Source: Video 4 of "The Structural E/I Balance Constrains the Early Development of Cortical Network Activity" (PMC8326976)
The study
The authors build cultured networks from embryonic rat cortex with set proportions of glutamatergic projection neurons and GABAergic interneurons, then follow cell numbers, synaptic currents and spontaneous activity for four weeks.

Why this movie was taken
It is one of six example recordings of spontaneous activity (three interneuron proportions, two ages). T25 is the medium proportion: 20–40 interneuron-source cells from the medial ganglionic eminence of E14 VGAT-Venus rats were added per 100 dorsal cortical cells from E16 wild-type rats. The culture is 28 days in vitro. Cells were loaded with Fluo-4 AM, which brightens when intracellular calcium rises. The added interneurons also express Venus, a green-yellow protein; the paper does not say how much it contributes to this image. Single greyscale field, 20× lens, no drug mentioned. Recordings were made at 1 Hz in 4 min sessions; the file has 600 frames, only about 89 distinct, so real time per frame is uncertain. No scale bar or clock.

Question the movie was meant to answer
How does calcium in the neurons of this network change over time without stimulation, and how does the timing compare between cells?

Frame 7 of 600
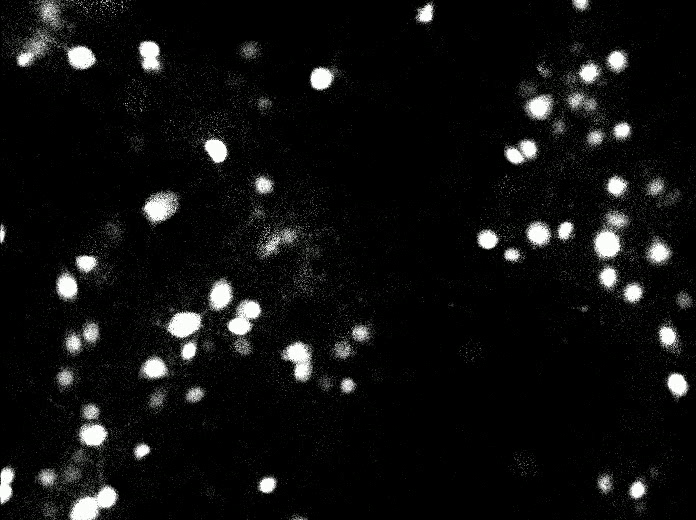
This four-week-old cortical network combines glutamatergic neurons, which excite their targets, with added GABAergic interneurons, which in mature cultures usually inhibit them. Both are wired by axons and dendrites too thin or too dim to see here, so the cell bodies stand in for the circuit. When a neuron fires, voltage-gated channels and, in part, NMDA receptors let calcium into the soma, and Fluo-4 brightens. Pumps and exchangers then clear the calcium over a second or more, so at 1 Hz each transient reports a burst better than a single spike. In other cortical cultures, recurrent excitation recruits many neurons into shared bursts, while inhibition helps limit their spread and duration. With no stimulus, the recording asks whether these cells fire together or separately.

The network has just fired together. In the images before this one all but two or three cells were dark; then, between one image and the next, dozens of compact somata lit in two loose populations, separated by a stretch with few visible cells that neurites probably cross. So sudden a change excludes steady Venus, resting calcium or poor health as the source of most of this brightness. The order of recruitment is hidden within a single sampling step. The dim, broad patches may be glia, weakly responding cells or neurons out of focus.

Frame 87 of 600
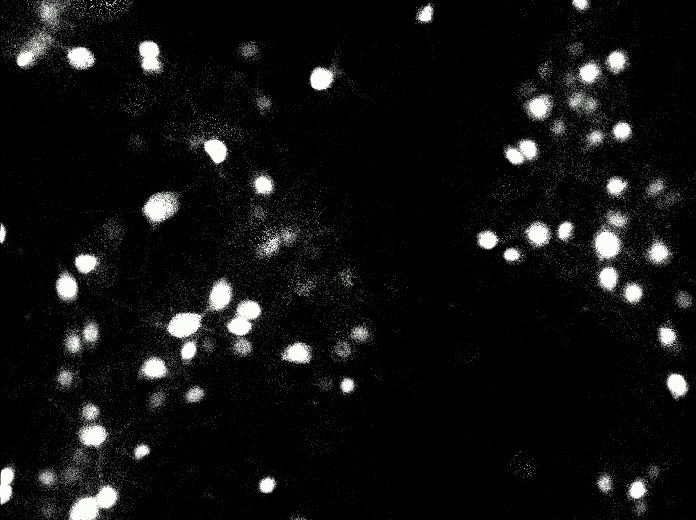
The network is firing shared bursts again and again. Ten came between the first note and the present one, mostly 2–5 images apart, each recruiting both populations between one image and the next. The image changes every two or three frames, 240 times in the file, which matches a 4 min session at 1 Hz, so the gaps probably last 2–5 s.

Some bursts filled dendrites and neurite bundles, revealing the mesh that probably carries recurrent glutamatergic excitation; others, like this one, show somata only. In one burst the neurites and soma rims lit while many soma centres stayed dark, and nearly every soma centre lit in the next image without the rims or neurites. A cell that had just flashed alone was a black hole in a later neurite-filled burst. Signal that moves inward and leaves nothing behind suggests each image shows the rise since an earlier one, so darkness means steady or falling calcium, not low calcium. Whether somata or neurites appear probably depends on when in the burst the image falls. Transmitter depletion, potassium currents and GABAergic inhibition probably end each burst.

One neuron, the lower of a touching pair in the left population, joined the first burst, then flashed alone several times and is missing from this one, so synchrony is not absolute.

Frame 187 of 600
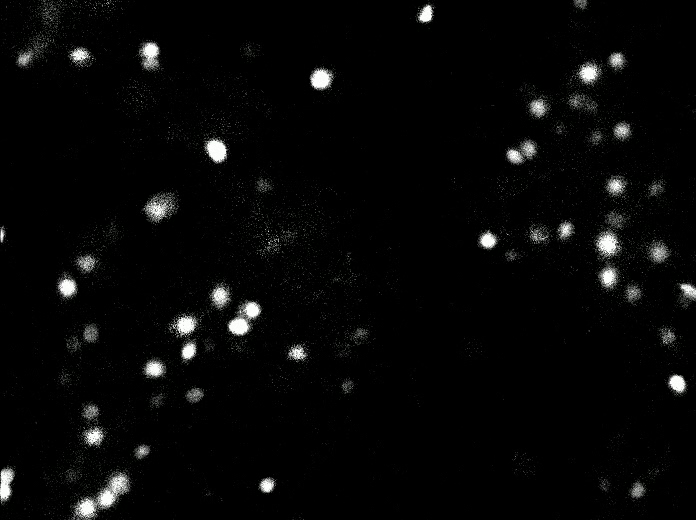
The network fired four more shared bursts soon after the last note, then stopped bursting for 28 images, probably about 28 s, and has now burst again. Nearly the same somata light in both populations, so the pause did not rewire who takes part. Other cortical cultures, with GABA-A receptors blocked, also fire series of closely spaced network bursts separated by tens of seconds of silence, attributed to fast synaptic depression plus slower cellular adaptation [PMC3795681]; similar fatigue could explain this pause. Neurites are dark and many somata dim, so this burst was either weaker or sampled late.

The pause was not silent. About ten cells flashed singly, mostly for one image, at different times. The cell pressed against the lower side of a burst-firing neuron was bright just after the last burst, dark in the next image, and lit again twice before the burst returned without it. Another, near the lower left, flashed strongly alone and yet joins this burst. Such cells can evidently fire outside the bursts without igniting the network.

Rises this brief and repeated fit neurons, perhaps interneurons or weakly connected cells, better than typical astrocyte events, which in rat cortex in vivo last about 25 s or more and recur about once in eight minutes [PMC387267]. Their identity is still unproven.

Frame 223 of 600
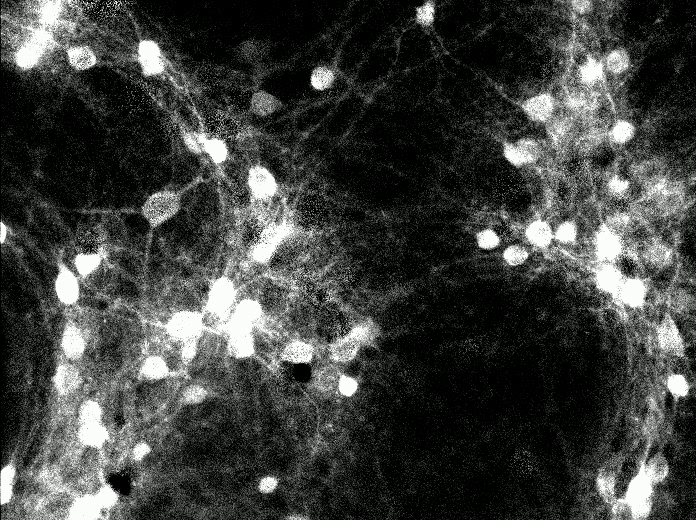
The network burst once more in the interval, showing somata alone, and after another quiet gap of about 7 images it has burst again, this time with calcium rising in dendrites and dense neurite bundles as well as somata. The gaps since the long pause, 8 and then 7 images, are still longer than the 2–5 seen earlier, as if the network is recovering slowly. Both populations lit between one image and the next, so any delay between them is unresolved. Fine processes run into the cell-poor middle, supporting the idea that neurites link the populations. Synaptic and voltage-gated calcium entry probably loads these thin processes quickly. Several cells that were faint in the last burst now shine.

During the gaps a few cells lit alone; one in the right population did so more than once without clearly joining this burst. Another, near the lower left, joined the burst of the last note, skipped the next one, and lit just before this onset; whether it helped trigger the burst is unknown.

That cell and the lone cell under its neighbour are now black holes. Both had flashed two images earlier, which again suggests that the image reports change: their calcium is falling while everything around them rises.

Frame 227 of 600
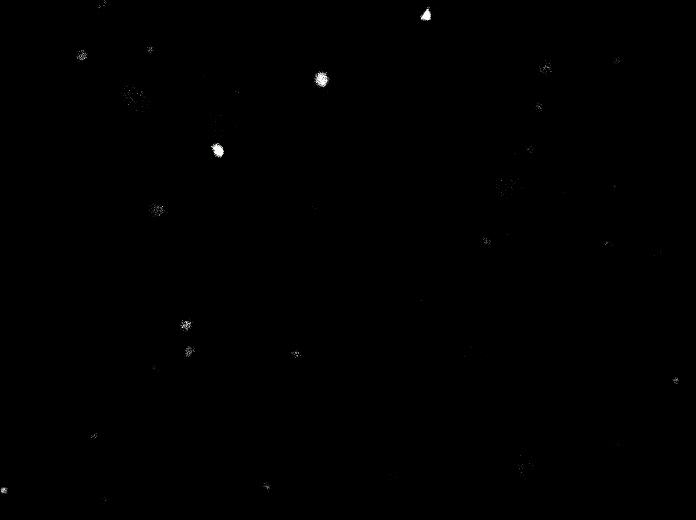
The shared burst has stopped recruiting calcium almost everywhere within one sample: dendrites, neurite bundles and most somata in both populations go dark together. If each image is a difference from an earlier one, as the black holes suggested, this means calcium has stopped rising, not that it has been cleared, so burst duration cannot be read from it.

Three neurons that joined the burst remain bright, two above the cell-poor middle and one in the left population. They either kept firing longer or accumulated calcium later; if the image is not a difference, they simply retain more.

Many other participants keep only a faint spot, smaller than the soma and near its centre. In the last sample the large neuron with long dendrites in the left population had a bright rim and dimmer centre; now only its centre shows. Calcium probably enters at the membrane and reaches the nucleus with a lag, so these late signals need not mean late firing.

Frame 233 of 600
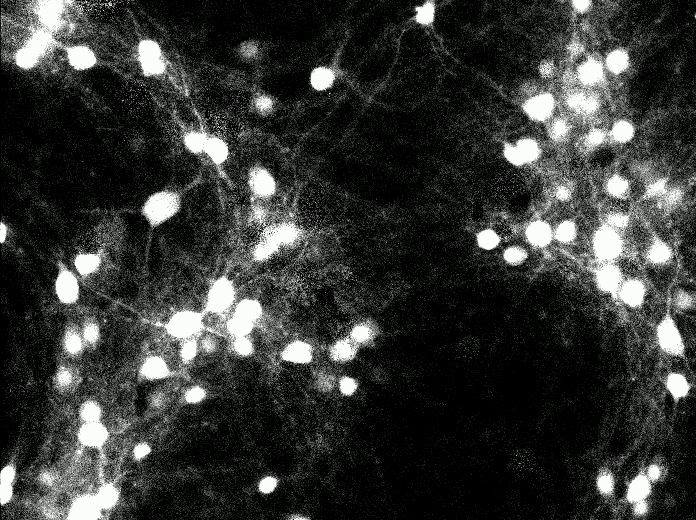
The network has fired another shared burst only four images after the last one, about 4 s if images were taken at 1 Hz. Its excitatory circuit had therefore recovered enough to re-ignite. The three neurons that outlasted the previous burst went dark one image later and now rejoin along with the rest, so their prolonged signal did not leave them unresponsive. Dendrites and neurite bundles fill again within the same image as the somata, as expected if recurrent glutamatergic input spreads quickly, but leadership stays unresolved.

The gap was nearly silent. One small cell in the right population rose faintly just before onset and then joined, which could be early depolarization or chance. It had flashed alone before the previous burst and missed it, so the same cell can fire with or without the network. Another, at the edge of the cell-poor middle, flickered without being clearly recruited. Broad dim patches also stayed out, perhaps glia.

One dark oval among the active left neurites followed no flash of its own, so a hole by itself may simply mark an unresponsive soma surrounded by bright neurites. The case that images show changes rests on cells seen to flash first, and on somata whose rims and centres lit in successive images.

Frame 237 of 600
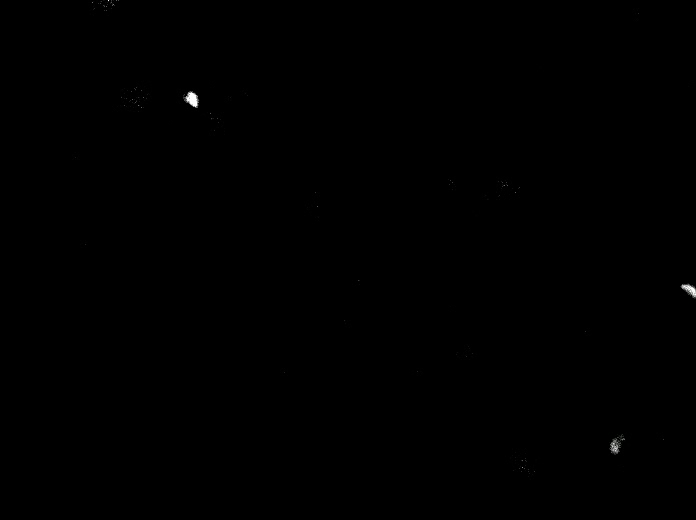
The shared burst has ended, and within one image the signal vanishes from the participating somata, dendrites and neurite bundles of both populations. The three neurons that outlasted the earlier burst are dark too, as are the central spots, so that lingering was not a fixed trait of those cells, unless this image simply falls later after firing stopped. So complete a loss from saturated somata in about a second is too fast for calcium clearance and Fluo-4 together, but is expected if the image shows only rising calcium.

Calcium is now rising in a few places that were not bright somata in the burst: a small cell among the neurites of the left population, a fainter one above the lower-right cluster, and a crescent at the right edge beside a dim soma. These may be weakly coupled neurons, including interneurons, firing just after the burst, or astrocytes, which in other preparations answer burst-released glutamate with delayed calcium release from stores. One image after one burst cannot show that the burst caused them.

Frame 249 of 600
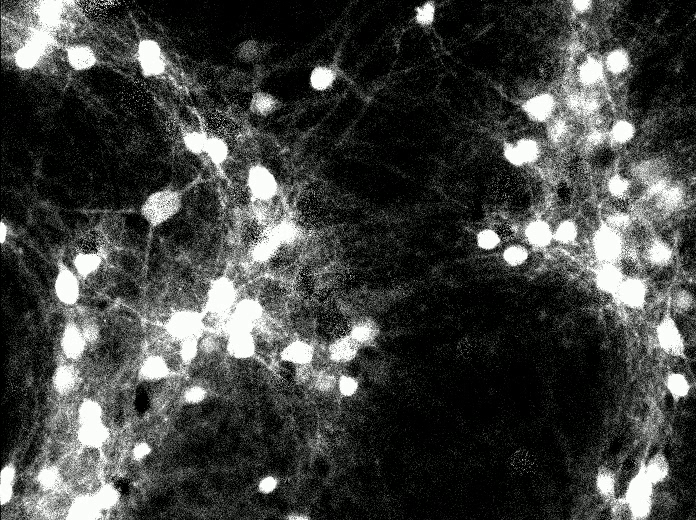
The network fired two shared bursts over this interval, separated by a near-silent gap, and reused most of the same somata in both populations. In the first burst only somata showed calcium. In the present one, dendrites and neurite bundles fill too. The large left-population neuron shows the same contrast: its soma was saturated in the first burst, but now it is dimmer with long dendrites visible. This fits the first burst being sampled later, with calcium already spreading into the soma centre, and this one nearer onset. A weaker first burst would also fit.

Between bursts one small left-population cell lit strongly and alone, then went dark. It is now a black hole exactly where it shone, as expected if its calcium is falling. Having missed both bursts, it seems weakly coupled to the network, like some interneurons or astrocytes. A cell near the lower left is a hole too, but for a different reason: it joined the first burst, glimmered just afterwards, and is probably still recovering while its neighbours fire again.

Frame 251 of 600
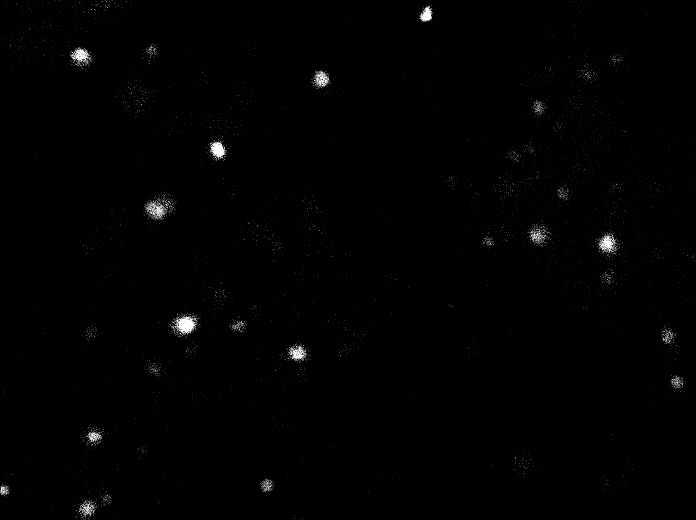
The shared burst has again stopped adding calcium across the network within one sample: dendrites, neurite bundles and most somata in both populations go dark, and what survives sits almost entirely in somata that had just fired. Under the subtraction reading, calcium entry has ended, although the cells may still hold raised calcium.

The leftovers support the nuclear-lag idea. The large left-population neuron keeps only a patch inside its soma, slightly off-centre, and the saturated soma below it keeps a compact core. The same sequence followed the earlier neurite-filled burst, as if calcium enters at the membrane and reaches the nucleus later. Slower loading of large somata or a few extra spikes would also fit.

The two neurons above the cell-poor middle outlast the burst again. Having gone dark with the rest once, they probably linger only when sampled early enough. One right-population cell that was dark during the burst now glows faintly, too weakly to call a delayed response.

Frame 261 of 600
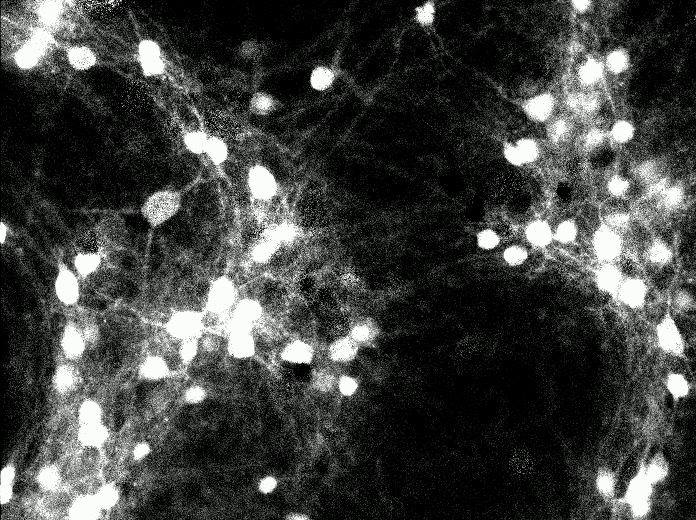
The network was nearly quiet for five images, then fired a full shared burst, with dendrites, neurite bundles and most somata in both populations filling within one image. Early in the gap a few neurons in both populations and some neuropil rose weakly together, one of them as a bright rim around a dark centre, and nothing followed in the next image. This may have been a failed ignition, perhaps because synapses were still depressed so soon after a burst, or only scattered firing; the images cannot tell these apart. The rimmed neuron is saturated now because it joined the new burst, not because the earlier rise continued inward.

Two neighbouring cells on the right population's inner edge then lit almost alone for one image. Both are now black holes, as expected if their calcium is falling. The hole beneath one left neuron also fits: that cell had brightened in the previous burst and now misses this one. Brief, solitary rises suggest weakly coupled neurons, perhaps interneurons, though astrocytes are not excluded.

The faint right-population cell rose further one image after it first glowed and now is a hole, so its post-burst rise was real.

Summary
Glutamatergic neurons in this network excite one another into shared bursts, which added GABAergic interneurons probably help limit; Fluo-4 reports the resulting calcium. The file holds 240 successive images, matching 4 min at 1 Hz, so one image probably spans 1 s. About 57 shared bursts occur, each in both populations. They usually come 2–5 images apart, but bursting stops for 28 images between frames 116 and 186 and for 13 before the last burst at 596. Between about 406 and 478 they come fastest, mostly 2–3 images apart and often dimmer. Membership is stable: in well-lit bursts a typical soma takes part in nearly all of them.

The movie almost certainly shows changes between images. Soma rims and neurites light first and soma centres in the next image (48 then 51), saturated somata go black within one image, and cells that have just flashed become holes two or three images later. Darkness therefore means steady or falling calcium, not low calcium. When bursts follow quickly, neurites rise again while soma centres are dark (66, 421, 478), probably because calcium there is still falling.

Other cortical cultures, with GABA-A receptors blocked, also fire bursts in series separated by tens of seconds, attributed to fast synaptic depression and slower adaptation [PMC3795681]. That could explain the gaps here but was not tested.

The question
Largely answered at this sampling rate. Calcium rises spontaneously in repeated, network-wide bursts, about one every 4 s on average, and neurons of both populations join within the same image. Order within a burst, leaders and any delay under about a second are unresolved. Synchrony is not absolute: some cells flash in the gaps, including the long pause, and often miss the next burst, although several join others. Burst duration and true amplitude remain unknown because somata saturate and images are differences. The 14-day recording of the same proportion shows only about ten bursts in a session, but it is a different culture. Interneurons cannot be identified, and one culture cannot show what their proportion does.

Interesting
1. Solitary cells flash mostly for a single image, some of them many times. That favours neurons, perhaps interneurons, over typical astrocyte events, which in rat cortex in vivo last about 25 s or more and recur roughly once in eight minutes [PMC387267]. Timing is fairly certain, identity is not. Venus imaged separately, astrocyte staining and patch recording would distinguish them.

2. Bursts take two forms: somata alone (7, 87, 187) or somata with neurites (223, 233, 249, 261). I favour sampling phase, early when neurites show and late when only somata do, because neurite-filled bursts are often followed by lit soma centres and soma-only bursts are not. Weaker bursts may contribute when bursts are close: in hippocampal microcultures a burst 5 s after another is shorter than one after 35 s [PMC4446271]. Fast imaging of unsubtracted data with electrode recording would test it.

3. Calcium rises at soma rims before centres (48 then 51 in nearly all somata; also 226, 251, 288, 356). Confidence is high for the sequence and moderate for the cause, spread from the membrane toward the nucleus. In hippocampal neurons the nuclear envelope added no measurable delay [PMC1950097], so distance through the soma and buffering are likelier than a barrier. Fast confocal imaging with a nucleus-targeted sensor would test it, and could ask whether bursts drive activity-dependent transcription.

